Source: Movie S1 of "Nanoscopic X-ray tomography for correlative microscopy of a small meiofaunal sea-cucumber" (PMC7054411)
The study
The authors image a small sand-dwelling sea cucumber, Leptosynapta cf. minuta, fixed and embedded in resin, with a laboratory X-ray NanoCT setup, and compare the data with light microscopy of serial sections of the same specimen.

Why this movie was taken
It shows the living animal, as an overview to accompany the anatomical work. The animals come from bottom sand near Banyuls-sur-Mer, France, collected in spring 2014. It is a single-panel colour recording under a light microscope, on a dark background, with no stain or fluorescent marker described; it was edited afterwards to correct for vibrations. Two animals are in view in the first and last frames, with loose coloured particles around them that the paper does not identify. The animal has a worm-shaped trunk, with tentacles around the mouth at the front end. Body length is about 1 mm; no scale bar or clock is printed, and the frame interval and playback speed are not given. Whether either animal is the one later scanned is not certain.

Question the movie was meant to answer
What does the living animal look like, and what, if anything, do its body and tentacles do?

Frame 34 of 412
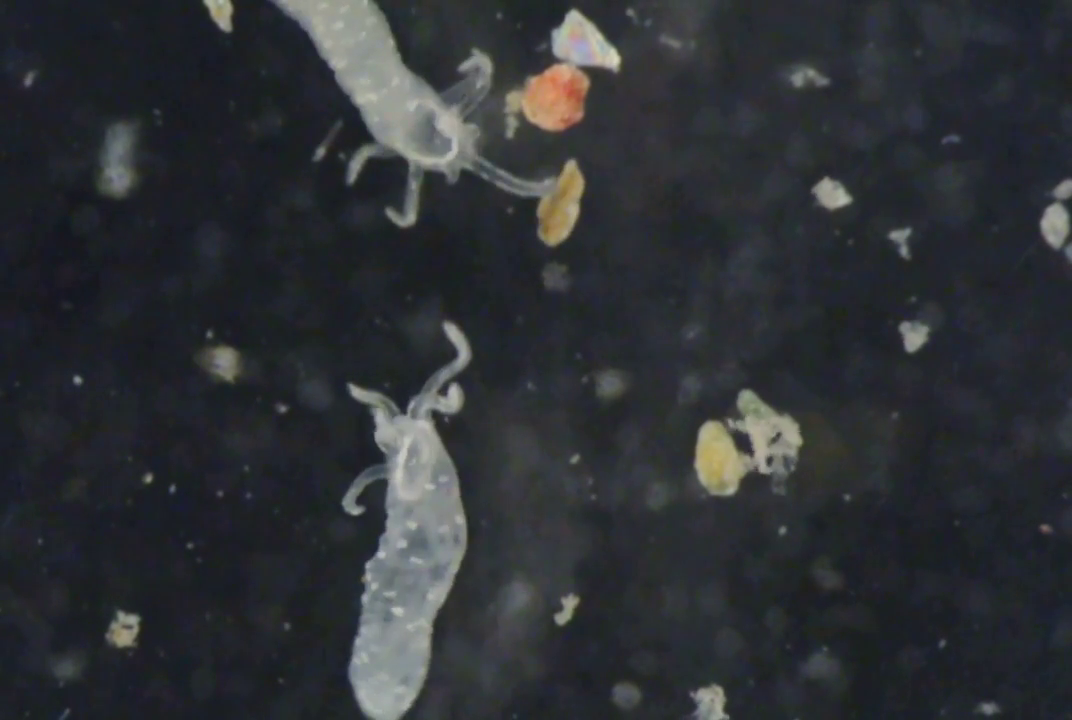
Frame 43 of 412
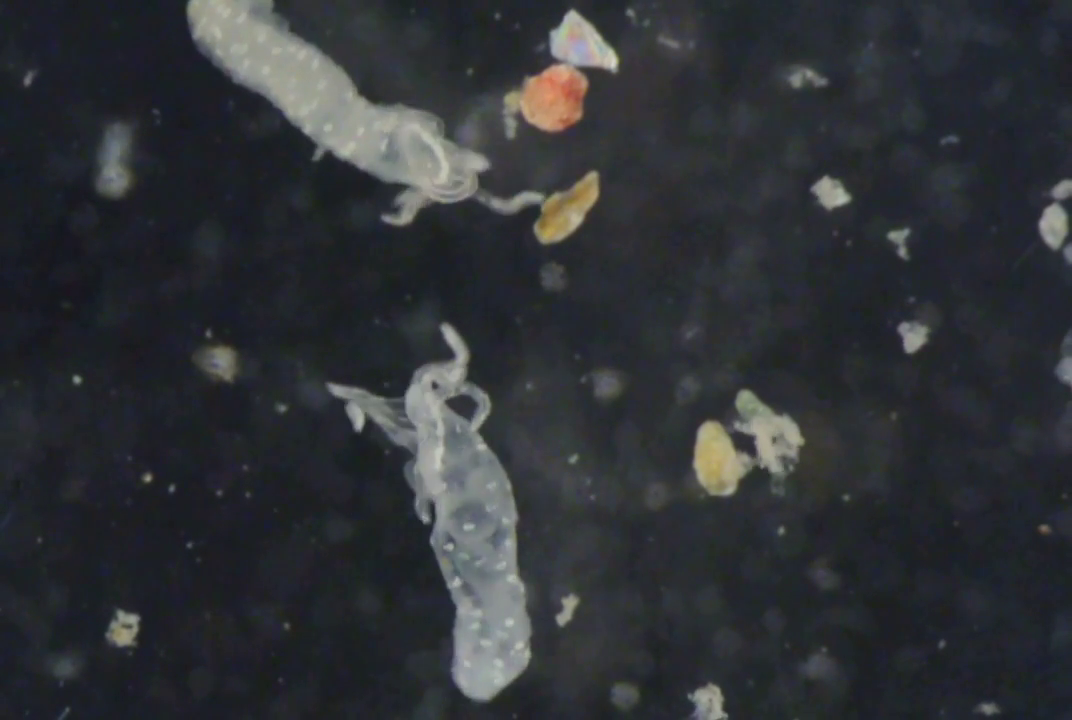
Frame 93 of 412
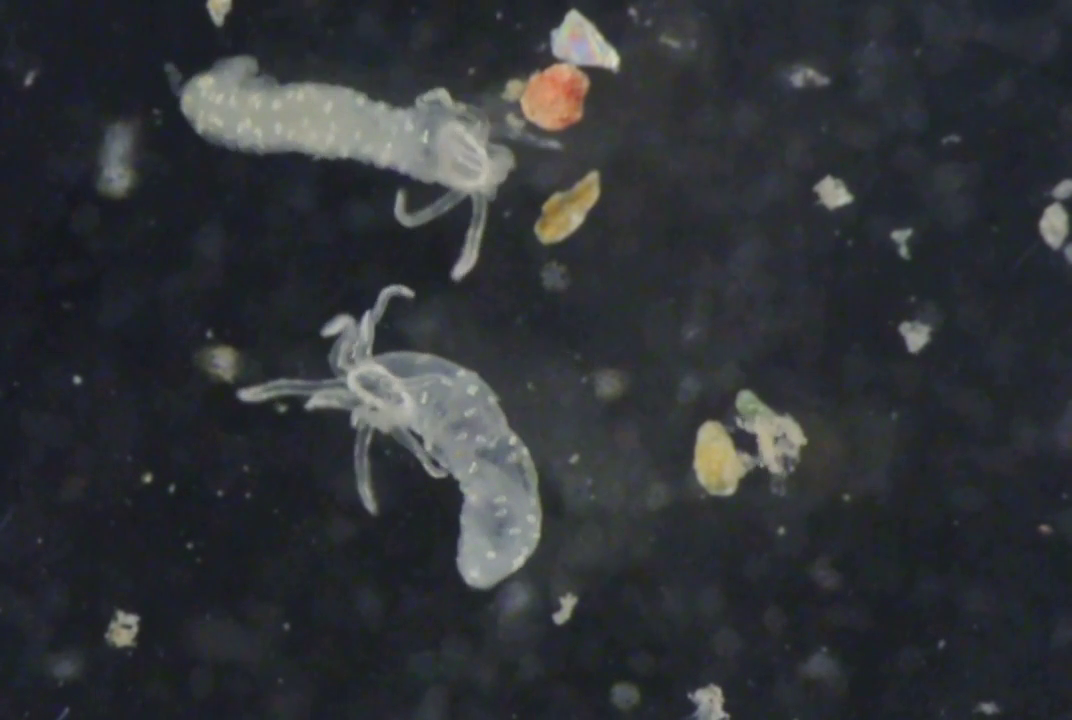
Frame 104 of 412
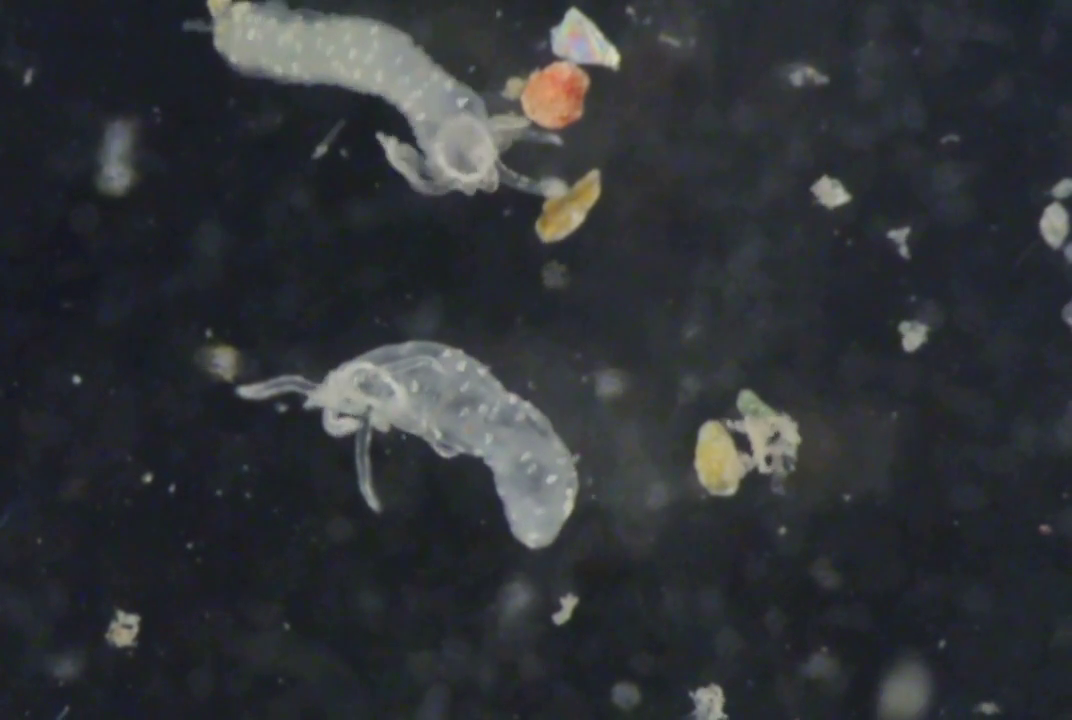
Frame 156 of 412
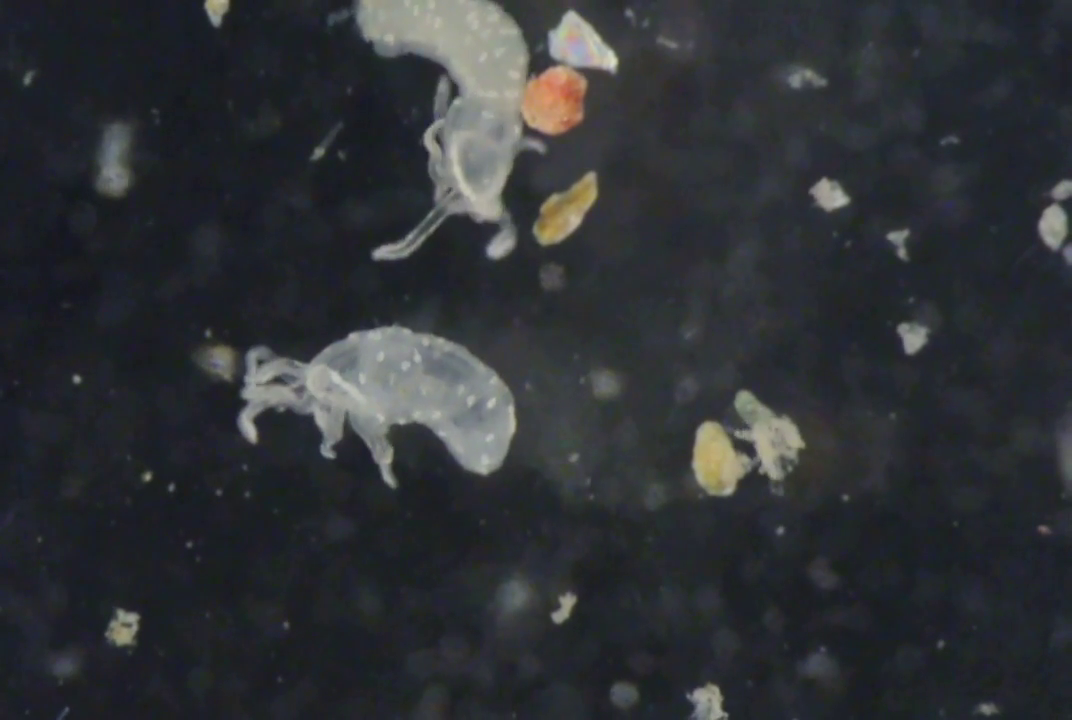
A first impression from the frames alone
Each animal keeps one bending direction for most of the movie, and the two are mirror images. In the sampled frames, the freer animal's trunk curves clockwise from crown to rear from about frame 34 to the end (59, 118, 177, 224, 271, 301, 353, 412). It is sometimes nearly straight (43, 324), but I see no clear opposite C after the early frames 1-12. The neighbour, whenever clearly bent from about 104 on, curves the other way (118, 141, 192, 317, 351, 411). The notes describe bending and unbending but not this constancy. Inference: one longitudinal muscle field may be dominant, or the body may have a built-in resting curve, with the two animals lying on opposite sides. It also limits how far either trunk can have rolled, because a half roll should reverse the apparent bend of a body-fixed curve. The many frames are not independent samples, and with two animals this may be posture persistence or chance.

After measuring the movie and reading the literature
One sea cucumber's bend reversed as it rolled
In one clip, one of two tiny sea cucumbers reversed the side it appeared to bend towards once, while its body rolled about 110-150 degrees around its long axis; whether the roll caused the reversal is untested, and the second animal does not clearly show the same.

First, what is missing. There is one movie, two living animals and one clear reversal with a large roll. No animal was turned over, and dorsal and ventral sides cannot be told. The neighbour does not clearly repeat the result.

Two Leptosynapta lie in a dish, and the first reader saw that each keeps one direction of bend and that the two are mirror images. I traced both trunks in all 412 frames.

For the lower animal the claim holds. It begins curved one way (14 of 17 frames), is straight at 15-22, then curves the other way: 360 of 363 frames from 50 on are clockwise, three flat, none reversed. Near-flat readings in the coil are tracing failures. For the neighbour the claim is half right: its strong bends have the opposite sign, but before frame 88 it was weakly bent the other way, and it is often almost straight. Opposite signs in two animals are a coin toss.

The telling period is the start. Bright skin dots cross the lower animal's trunk in one direction in frames 1-50: 100 of 150 tracks, against 3 the other way, with single dots crossing up to 126 degrees. The summed roll is 112-146 degrees, agrees in rear, middle and front, and reverses when the film is run backwards. The calcareous ring turns from open-faced to edge-on. The bend's only reversal falls inside this roll. In frames 80-160 there is little roll and no sign change, and frame 240 shows the same face as frame 140.

So the bend may belong to one side of this animal's body, seen from two angles; I put that at about even. A fixed bend in projection fits (R2 0.88-0.89), but I left out frames 35-50, where it fails. Direct matching of distant frames did not recover the roll, and a weak match at 325 disagrees with its neighbours. The neighbour changed sign with about 2 degrees of roll at the start and about 40 by frame 110, which shows that active bending can do it. A C-shaped animal on its flank may also keep its sign for plain mechanical reasons.

Ventral is a guess for the concave side, from the tilt of the crown. The scan offers no support for one dominant muscle field.

The parts of the paper read use the movie only as an overview. The nearest known case, rolling fly larvae, differs: their bend passes round the body as they turn. What remains is one co-occurrence and a way to test it.

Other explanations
1. Active reversal of bend that coincided with the roll, or that itself rolled the body (about 40%). For: the trunk is active throughout; the neighbour went from weak minus to strong plus with almost no roll at the start; only one event exists. Against: the lower animal shows no reversal in frames 50-412, but its roll is bounded only at 80-160, 140 to 240 and 250 to 285.

2. Posture persistence and gravity: a C-shaped animal lying on its flank resists rolling, so its sign lasts whatever the cause. Compatible with either account; explains the constancy, not the reversal. About 60% that it contributes; not tested.

3. Tentacle contact keeps both animals bent towards each other late in the movie (about frames 280-412). Cannot explain frames 50-270. About 10% as main cause.

4. Chance for the 'mirror image': two animals and two signs give opposite signs half the time. Not excluded; the default for that part.

5. Artefact of tracing, stabilisation or splicing for the bend sign (under 3%): debris stays still, shapes are plain by eye, and trimming the head end leaves the lower animal's signs unchanged.

6. Dot motion is skin sliding or tracing drift, not roll (under 8%): the same method drifted falsely after frame 160, in the coil, and direct matching does not confirm the roll. Against: single dots cross from near one edge to near the other, all three trunk regions agree, and the calcareous ring turns from open-faced to edge-on.

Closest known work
Nearest: PMC13615696 (opened, passages), fruit-fly larvae rolling in a C-bend. Same: C-bend with rotation about the long axis. Differs: there muscles pass into and out of the inner curve as the body turns, so the bend is not tied to one side; here, in 1 animal, the apparent bend reversed with the roll. What is left as new is only that one co-occurrence in a synaptid.

PMC10649083 (opened, passages): Apostichopus swings its body to change direction near food. Holothurian trunk bending, but a footed species; no side preference or roll in the passages read.

PMC3435416 (opened, passages): nervous system of Leptosynapta clarki. Same genus; no bend side or posture in the passages read.

Five searches gave no title or opening on bend direction or roll in synaptids. Classic synaptid monographs are outside this index, so that absence is weak. A preferred flexure side is ordinary for worm-like animals (established knowledge).

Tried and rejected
First midline on the whole mask: tentacles swung the head end and gave false values for the neighbour, so the front part was trimmed. Summed dot roll after frame 160 reached about -125 deg; judged drift in the coil, since correlation gave about -28 and direct matching of 140 to 240 gave -6. Direct matching to frames 262-345 is weak (r 0.32-0.39), and 140 to 325 gave +68 deg, which would mean a different face; at that strength I trust neither this nor the near-zero values at 335 and 345, so late roll is not bounded. Direct long-lag matching inside the roll failed to recover it (values under observation details). Paired jumps near frames 57-67 are coordinate slips; the plain correlation sum keeps an extra -24 there. Shortening of the trunk while the bend should point out of the picture was not measured cleanly. A check returned nothing. The 40 calls are used up, so nothing more could be run for this revision.

